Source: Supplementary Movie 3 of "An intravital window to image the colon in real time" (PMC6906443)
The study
The authors implant a glass-and-titanium window in the abdomen of mice, with a ferromagnetic scaffold under the colon that external magnets can lift to hold the colon against the window, and use it to image the colon in living, anaesthetised animals.

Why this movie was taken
It illustrates the image processing used for recordings of colonic myenteric neurons in a Pirt-GCaMP3 mouse. Green is GCaMP3, a calcium sensor that is brighter when calcium rises. The same recording is shown in four panels: (a) unprocessed; (b) sphere tracking in Imaris, where coloured balls are software markers on tracked cells and lines are their paths, coloured by time (blue early, red late); (c) after sphere-tracking stabilisation; (d) after a further stabilisation step in Fiji. Frames were captured at about 0.8 per second; the printed clock runs from 0 to about 2 min. Scale bars 100 µm, drawn at different lengths in different panels. No nerve stimulation is mentioned for this movie.

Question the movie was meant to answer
How do the cells move within the field during the recording, and how does the image motion compare between the processing steps?

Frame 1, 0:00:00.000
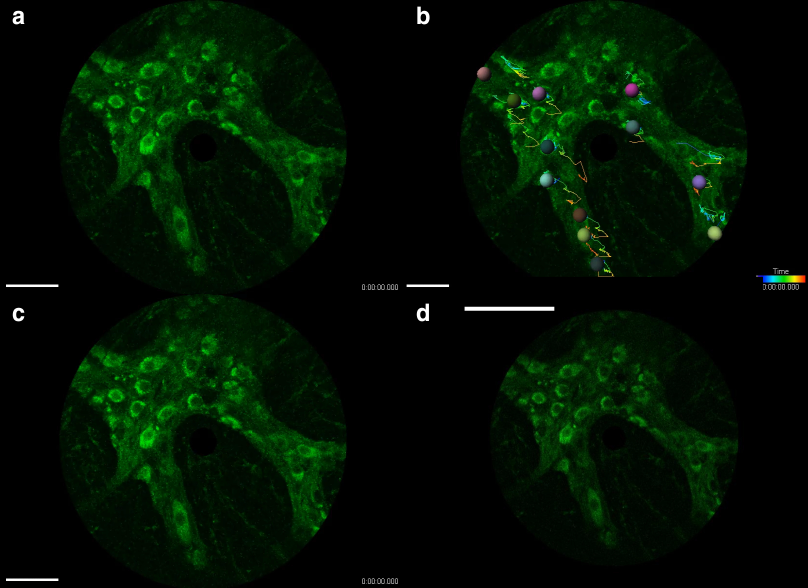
This is part of the myenteric plexus, the nerve network between the colon's circular and longitudinal muscle layers that coordinates gut contractions. Neuron bodies crowd into a ganglion that continues into two broad nerve strands, some holding further neurons, while thin fibres cross the darker surroundings, probably over muscle. GCaMP3 outlines many neurons as rings around dim nuclei, since the sensor is largely kept out of the nucleus. Firing admits calcium through voltage-gated channels and should brighten a cell body for about a second or more, so sampling near 0.8 frames per second could catch bursts but not single spikes.

These neurons are embedded in a wall that moves with muscle contraction, breathing and pulse. The recording tests how far they are carried and whether stabilisation can hold each one in place for calcium measurement.

At time zero, the ganglion is sharp and most neurons have modest signal. A few are brighter, which could mean higher calcium or simply more sensor. The pre-drawn tracks span tens of micrometres, and many neighbours share similar zigzags, as expected if tissue carries the neurons together. Paths in the right-hand strand differ, suggesting local deformation or tracking errors.

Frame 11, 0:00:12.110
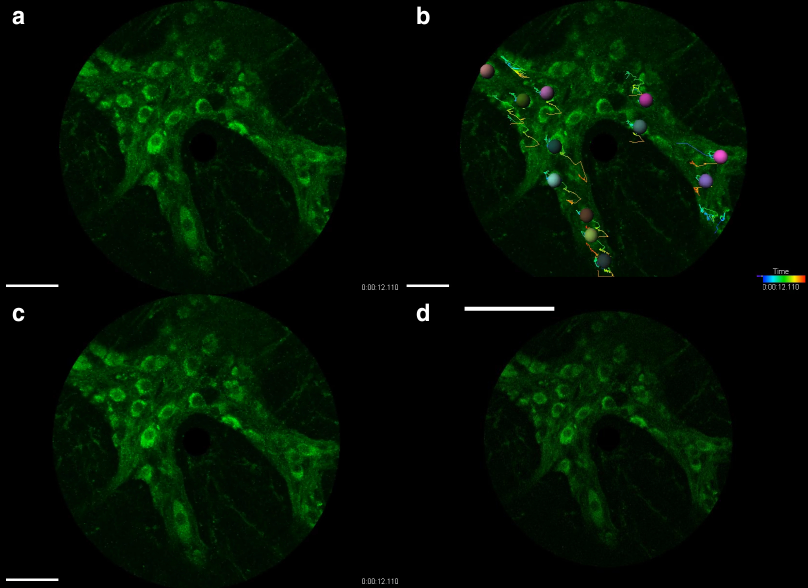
The ganglion and both strands are being carried sideways together, toward the right-hand strand, by roughly 15 µm in 12 s. The shift builds gradually, without reversal, and most tracked neurons move similarly while keeping their spacing. That fits passive transport by the gut wall, probably slow muscle tone or settling of the colon. The breathing and pulse rhythms expected in a mouse are too fast to resolve at this sampling rate. The round dark spot stays fixed as neurons slide past, so it belongs to the optics, not the tissue.

The right-hand strand shares this drift, so deformation is not evident there yet. One marker in the ganglion's right part instead jumps diagonally, probably onto a neighbouring cell; markers also come and go near the strand's edge. After sphere-tracking, neurons hold their places while the field outline shifts; the second step adds little visible improvement so far. No neuron shows a clear GCaMP3 transient, and small brightness differences could reflect focus.

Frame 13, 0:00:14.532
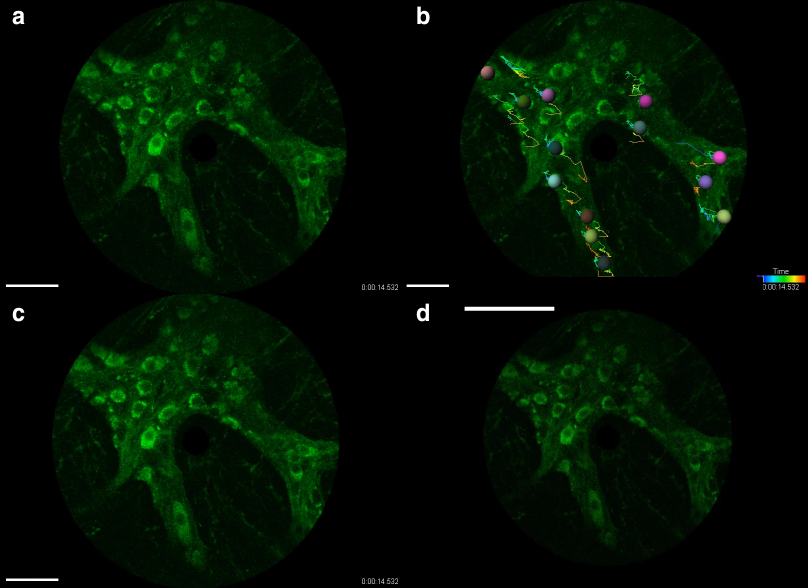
The gut wall now seems to be moving in depth as well as sideways, so the optical section cuts the plexus at a slightly different level. Over about 2.4 s, cell bodies in the ganglion's right part and the right-hand strand progressively lose their crisp GCaMP3 rings, and the elongated cell beside the dark spot dims. Meanwhile, thin fibres over the presumed muscle beside the ganglion become easier to see. Neurons in the left part stay fairly sharp, so the sheet is probably tilting or bending, perhaps through muscle tone or respiratory displacement.

Lateral carriage is only about 4 µm, now mostly along the strands away from the ganglion, and much the same in the ganglion and both strands, so it gives no sign of local strain. Both stabilised versions hold neurons in place but retain the focus loss, which lateral realignment cannot restore. The dimming on the right is therefore poor evidence of falling calcium, and no convincing transient appears. A marker reappearing in the right-hand strand reflects intermittent tracking, not a new cell.

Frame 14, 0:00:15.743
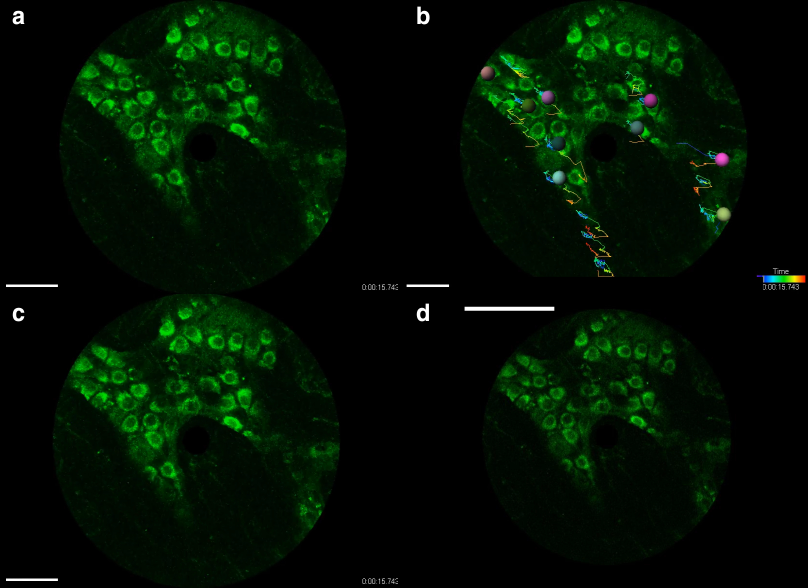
The gut wall has probably jumped in depth within about 1.2 s, much faster than the earlier drift, so the optical section now cuts another level of the plexus. Densely packed neurons show crisp GCaMP3 rings throughout the ganglion, including a row along its far edge that was barely visible before. Meanwhile the left-hand strand and its neurons disappear, and only scattered bright profiles remain of the right-hand strand. Calcium entry could brighten neurons together, but it would not reveal new cell outlines while removing whole strands. A contraction or a deep breath could move the wall this way; the frames cannot tell which, or in which direction it moved.

The earlier focus loss may have been the start of this shift. Markers drop out along the left-hand strand, and those remaining in the ganglion may sit on different neurons. Both stabilised versions show the same plane change, so brightness before and after cannot be compared as calcium. The bright, elongated cell beside the dark spot may simply be better centred in focus.

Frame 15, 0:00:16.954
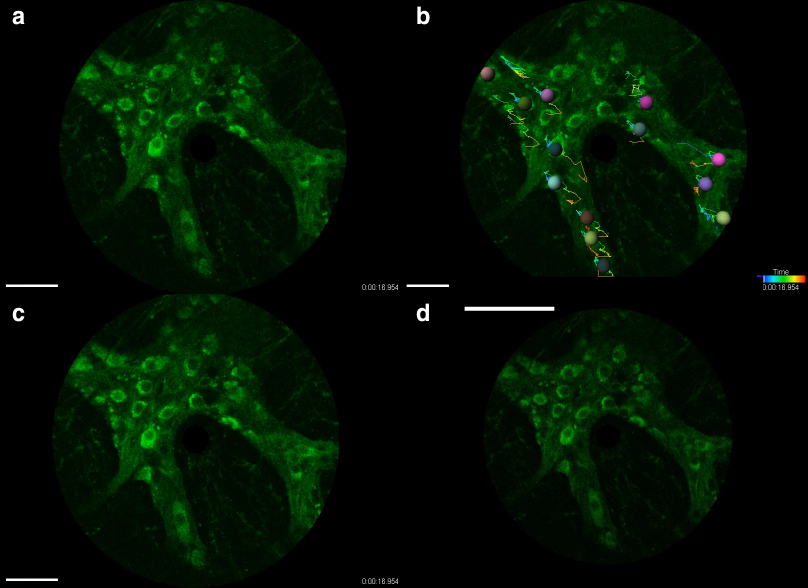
The gut wall has moved back in depth within about 1.2 s, so the jump was a brief excursion, not a lasting new position. Both strands are in the optical section again, along with a side branch of the left-hand strand and thin fibres over the presumed muscle, while the row of neurons along the ganglion's far edge has faded to blurs. Out and back in under about 2.4 s favours a deep breath or body twitch over a sustained colonic contraction, though a short muscle twitch remains possible.

The section again shows softened neurons on the right and clear fibres, so the earlier focus loss was probably a separate, slower drift, not the start of this jump.

Markers return along the left-hand strand because its neurons are back in focus. One neuron at that strand's root now looks bright, but the plane change prevents reading this as calcium entry. Neither stabilised version removes the excursion.

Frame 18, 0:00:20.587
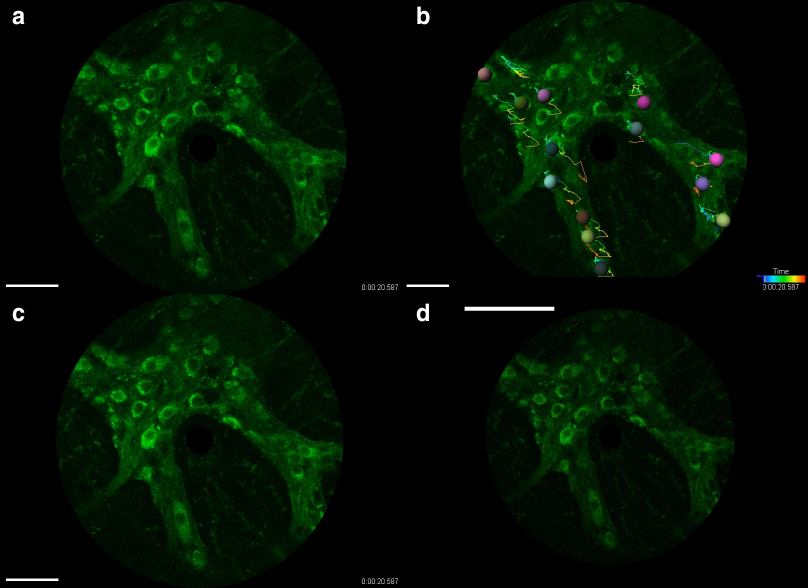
The gut wall is now easing back sideways, carrying the plexus roughly 5 to 8 µm away from the right-hand strand over 3.6 s, opposite to the first drift. The movement is gradual, and most tracked neurons in the ganglion and both strands share it, so passive transport still fits. Its reversal weakens the earlier idea of simple settling and favours slowly changing muscle tone or elastic recoil, though neither can be seen directly.

The depth jump does not recur. Nuclei and GCaMP3 rings become somewhat clearer in both strands, suggesting a small residual change in tilt or depth. The neuron at the left-hand strand's root stays bright, dimming only slightly by the end, while its neighbour at the side branch looks smaller and fainter. Calcium recovery could contribute, but the changing section explains both without firing. After stabilisation the neurons stay almost still while the field outline shifts instead, showing that this slow lateral motion is correctable, unlike the depth excursion.

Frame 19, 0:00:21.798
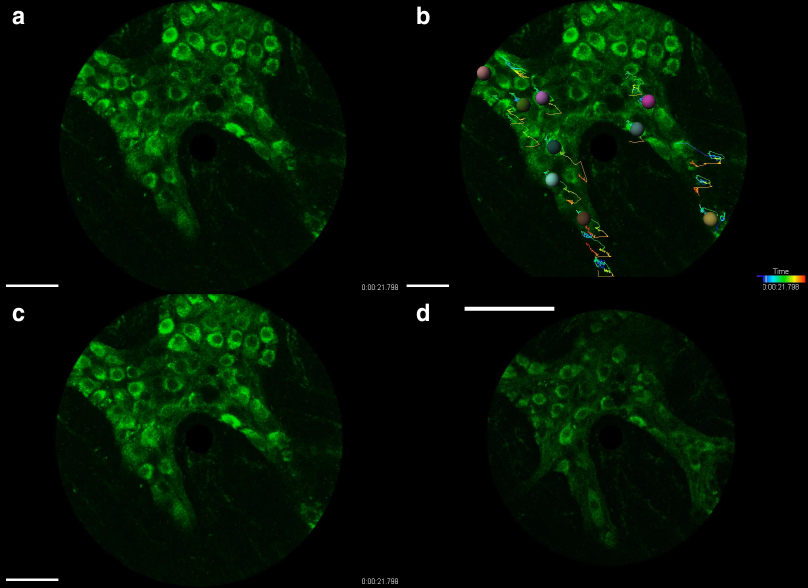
The gut wall has jumped in depth again, about 6 s after the first excursion and within one 1.2 s frame interval. The optical section cuts much the same second level: the crowded neurons along the ganglion's far edge regain crisp GCaMP3 rings, while the outer left-hand strand and most of the right-hand strand drop out. The root of the left-hand strand shows several neurons this time, so the depth or tilt is probably not identical. Remaining markers move only slightly, and those on the lost strand segments vanish or are reassigned.

Returning to a similar level favours a repeatable movement, perhaps a breath that slow sampling catches only occasionally, over a random twitch; two events cannot establish a rhythm. The elongated cell beside the dark spot brightens again with this plane, supporting focus over calcium entry. Sphere-tracking retains the jump. The Fiji panel still shows the earlier level, so it may have dropped this frame or be lagging; lateral alignment could not restore lost tissue.

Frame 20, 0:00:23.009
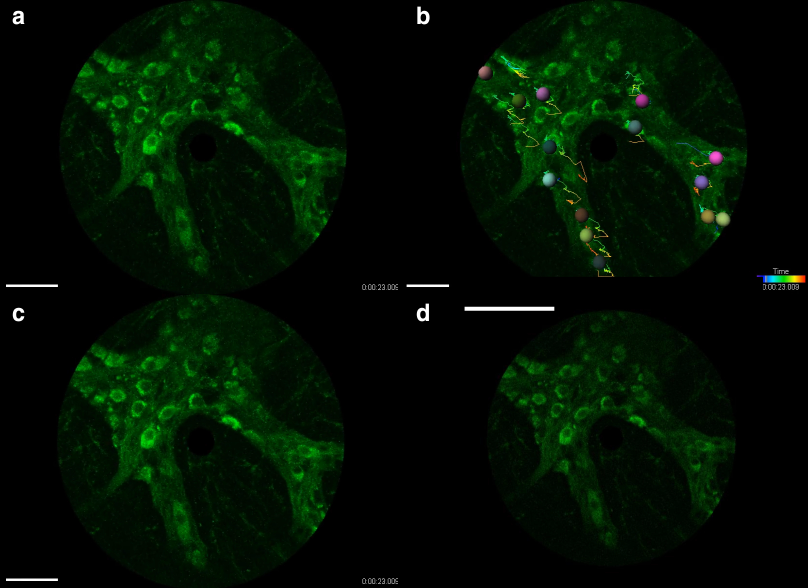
The gut wall has dropped back within one 1.2 s interval, so the second excursion, like the first, lasted less than about 2.4 s. The optical section again cuts both strands, the side branch and the fine fibres over the presumed muscle, while the crowded neurons along the ganglion's far edge fade to faint blurs. Recovery of the earlier view points to an elastic, mainly depth-directed movement. A breath or brief muscle twitch still fits; sustained contraction does not.

The neuron at the left-hand strand's root is bright again, as it was before the jump, suggesting a steady property such as high sensor content or baseline calcium rather than a new transient. The elongated cell beside the dark spot also stays fairly bright, so focus explains only part of its brightness.

Markers reappear on the strands as their neurons return. The Fiji panel shows no excursion now either, which weakens a one-frame lag and favours an omitted frame.

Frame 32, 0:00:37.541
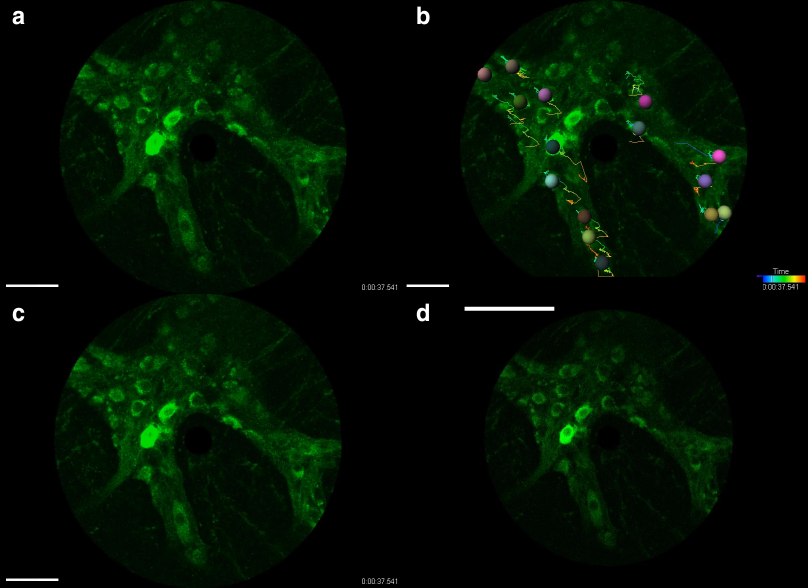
Two neighbouring neurons have now almost certainly taken up calcium, the first convincing transient in this recording. The already bright neuron at the left-hand strand's root and the one beside it, toward the dark spot, change little for about 9 s, then brighten strongly within one 2.4 s step and stay bright for at least another 2.4 s. Nearby cells and both strands stay at similar brightness and in much the same focus, unlike in the depth jumps, so a plane change is unlikely.

Probably both fired a burst, opening voltage-gated calcium channels. A single spike's GCaMP3 signal would normally be fading by now. They could share synaptic input or one could excite the other; sampling is too slow to tell which led.

The plexus moves roughly 10 µm toward the right-hand strand and slightly along the strands, mainly after the neurons brighten. That order does not show that they drove the muscle. Both stabilised versions preserve the transient, letting each neuron be followed in place.

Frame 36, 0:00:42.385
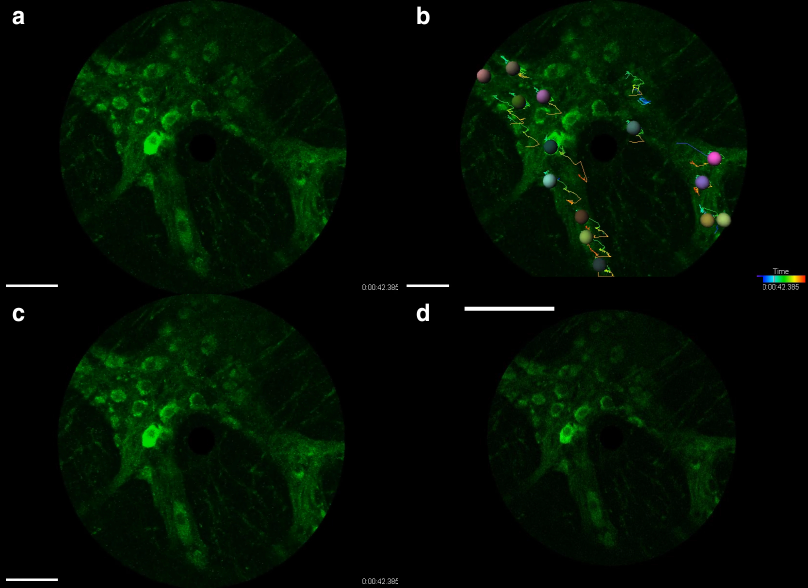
The two active neurons are now clearing calcium, at different rates. The neuron nearer the dark spot fades stepwise over about 5 s, from a bright profile to a modest GCaMP3 ring, while the one at the left-hand strand's root stays strongly bright but shrinks in bright area, its darker interior starting to show. Most of this precedes any obvious focus change, and adjacent rings dim little, so falling calcium is likely. Pumps and exchangers probably remove it once firing slows. The root neuron may have fired longer, taken in more calcium, or simply started from a higher baseline.

In the last 1.2 s the wall also shifts in depth: the elongated cell beside the dark spot nearly disappears and fine fibres over the presumed muscle sharpen, so the final dimming is less trustworthy. The plexus goes a few micrometres further toward the right-hand strand, then slides back by roughly 10 µm. The ganglion and both strands share this almost equally, so the sheet is carried intact. A marker in the right-hand strand that travels farther is a tracking error. Stabilisation keeps the fading pair in place, but not the lost focal plane.

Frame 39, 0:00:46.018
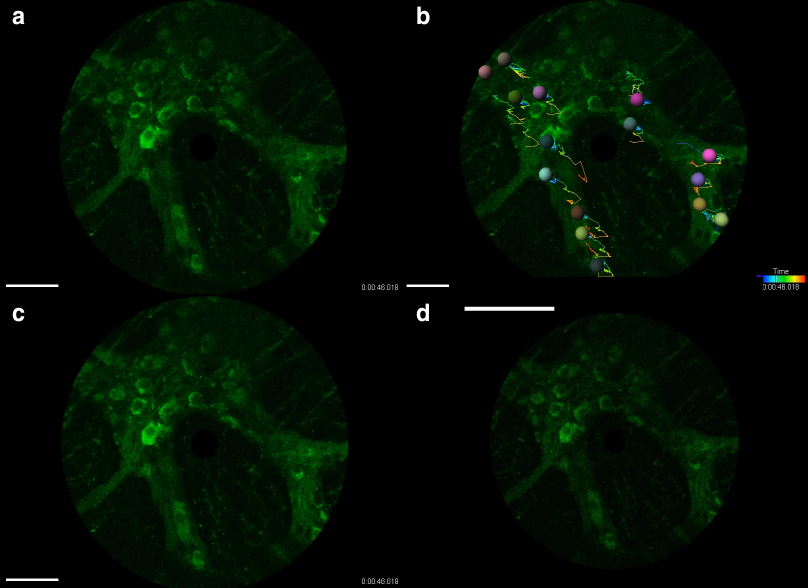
The root neuron of the left-hand strand is still clearing calcium. Its cell body goes from almost solidly bright to a smaller bright ring with a darker nuclear region over 3.6 s. The fall begins in the first 1.2 s, while the view is nearly unchanged, so pumps and exchangers are probably removing calcium now that firing has eased. Its partner is already faint, which supports a longer burst or larger calcium load in the root neuron, though it also started brighter.

The wall then shifts depth or tilt within the next 1.2 s. The side branch comes into view while rings in the upper ganglion soften, so later dimming is partly focus; unlike the two jumps, this level persists.

The ganglion is carried roughly 12 to 14 µm, away from the right-hand strand and toward the ganglion end. The right-hand strand follows by about 9 to 11 µm, so the sheet moves mostly as a unit, with at most a little strain. One marker there creeps much farther than the tissue, probably a tracking error. Stabilisation removes most sideways motion, not the refocusing.

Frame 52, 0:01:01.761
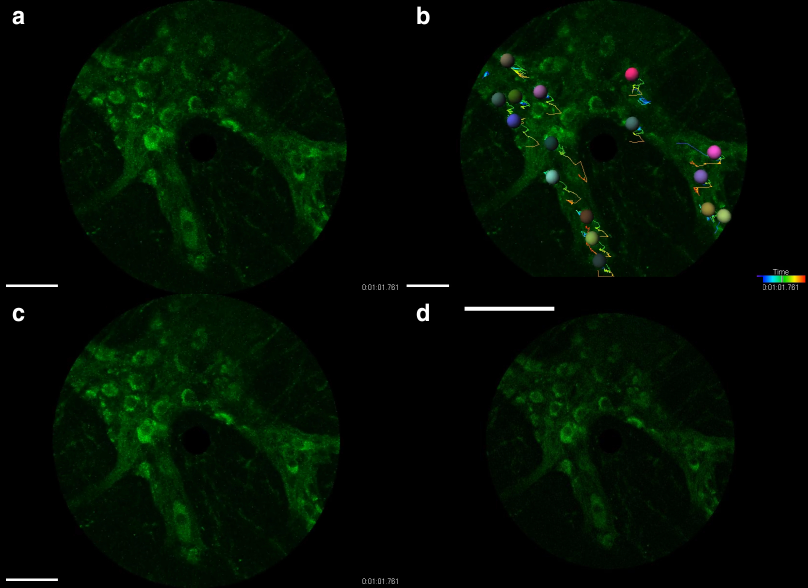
The root neuron of the left-hand strand finishes its calcium recovery early in this interval. Within about 4 s its cell body is back near its level before the burst, a moderate GCaMP3 ring around a dim nucleus, and it then stays steady and brighter than its neighbours, which fits a high resting signal. The partner shows no second transient.

At 0:47 the Fiji panel alone briefly shows the far-edge level. Two neurons in the ganglion's right part and one beside the dark spot are about twice as bright as when this level was last seen in that panel at 0:16, while neighbouring cells are unchanged. They had probably taken up calcium out of the usual section, though a single glimpse gives no time course.

The section also drifts slowly: a large neuron farther along the strand gains a sharp dark nucleus, and cells at the side branch become clearer.

The ganglion eases away from the right-hand strand and then returns, ending close to where it began. The left-hand strand ends roughly 15 µm farther on, supporting local strain, unless oblique refocusing mimics it. Sphere-tracking lets the ganglion and right-hand strand slip by about 10 to 15 µm; the Fiji step holds both better.

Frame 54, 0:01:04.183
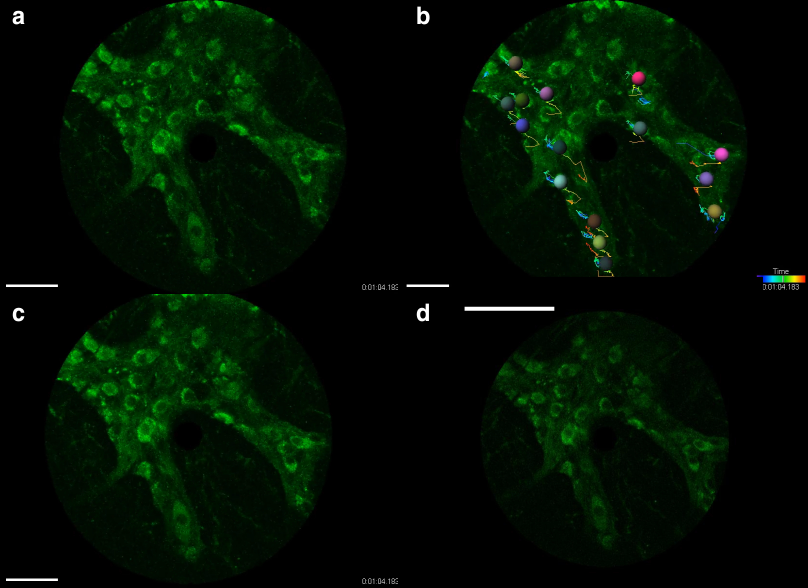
The gut wall has shifted in depth again, but this excursion is only partial. In the last 1.2 s, cells at the far rim of the view and along the ganglion's left edge become crisp and bright, and several rings in the right-hand strand sharpen. The left-hand strand stays in section this time, while its side branch and the fine fibres over the presumed muscle fade. If the image is scanned row by row from the far edge, a very brief movement could have caught only its first part; a different tilt could also explain it. Gains and losses together argue against a shared calcium rise. The root neuron's ring barely changes, so there is no sign of renewed firing.

The plexus is also carried roughly 12 to 17 µm toward the right-hand strand, about a third of it in the first 1.2 s. Both strands and the ganglion travel fairly similar distances. A breath, or a muscle movement, could produce this combined shift. Sphere-tracking holds the left-hand neurons but keeps the plane change. The Fiji panel holds them and shows no excursion at this moment, so its frames are not the same views. The outermost right-hand marker drops out near the field edge, a tracking loss, not a lost cell.

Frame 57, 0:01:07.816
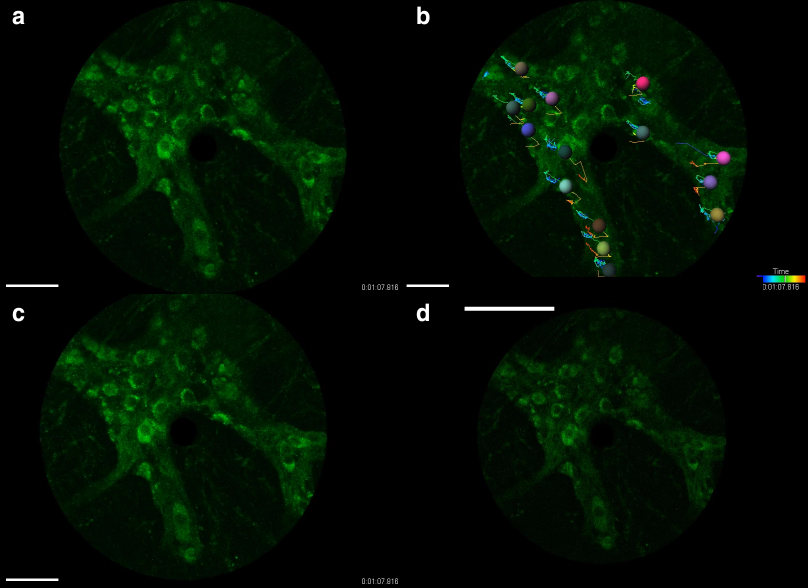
The gut wall has come back in depth, so this partial excursion, like the two larger jumps, was probably brief, lasting under about 2.4 s at the far edge. Cells at the far rim and left edge lose their crisp GCaMP3 rings within the first 1.2 s. The left-hand strand's side branch returns over about 2.4 s, with fine fibres and the ring at the strand's tip becoming clearer, so tilt may settle a little more slowly.

The sideways carriage does not reverse. The left ganglion and strand move another 10 to 15 µm, toward the right-hand strand and along the strands, then almost stop in the last 1.2 s. Right-hand cells move about 8 to 10 µm, hinting at slight local compression. A quick, breath-like depth movement over slower muscle-driven drift would fit, though neither source is visible.

The root neuron's ring and the elongated cell beside the dark spot change little, giving no sign of new firing. Both stabilised versions hold the left-hand neurons in place. The sphere-tracked view keeps the refocusing, while the Fiji view, which showed no excursion, has none to recover from.

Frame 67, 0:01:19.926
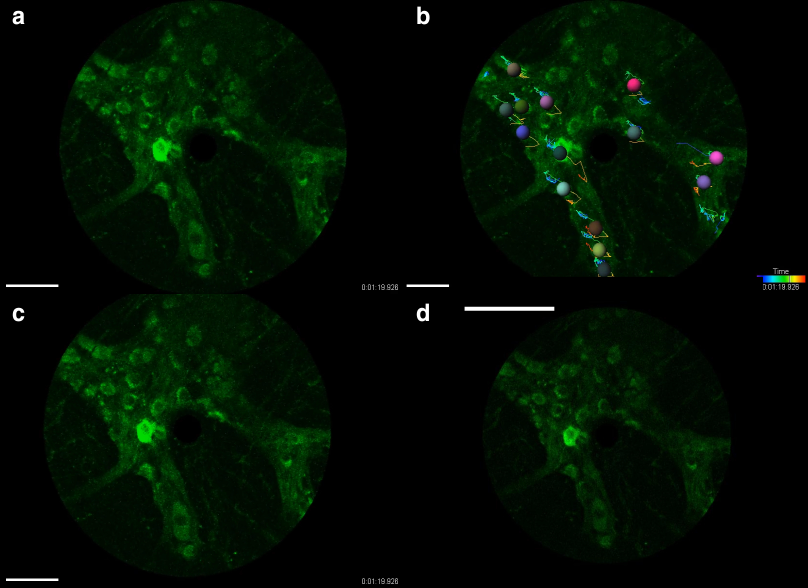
The root neuron of the left-hand strand is taking up calcium again, about 40 s after its first transient. Its GCaMP3 ring changes little for several seconds, then rises over roughly 3.6 s, faintly at first and then in two strong steps, until the cell body is almost solidly bright, and it has levelled off in the last frame. Most of the strand stays in the same section and neighbouring cells do not brighten, so refocusing is unlikely. The climb is about as fast as the first, so a similar burst of firing is likely, though a release from internal stores could also contribute.

The partner brightens at most slightly, so the two neurons need not fire together. Two events do not establish a rhythm.

Meanwhile the wall carries the plexus roughly 10 to 15 µm back from the right-hand strand. The drift is gradual and starts before the strong rise, so this burst did not trigger it. Both stabilised versions keep the active neuron in place, while cells on the ganglion's right side soften and the outermost right-hand marker is lost.

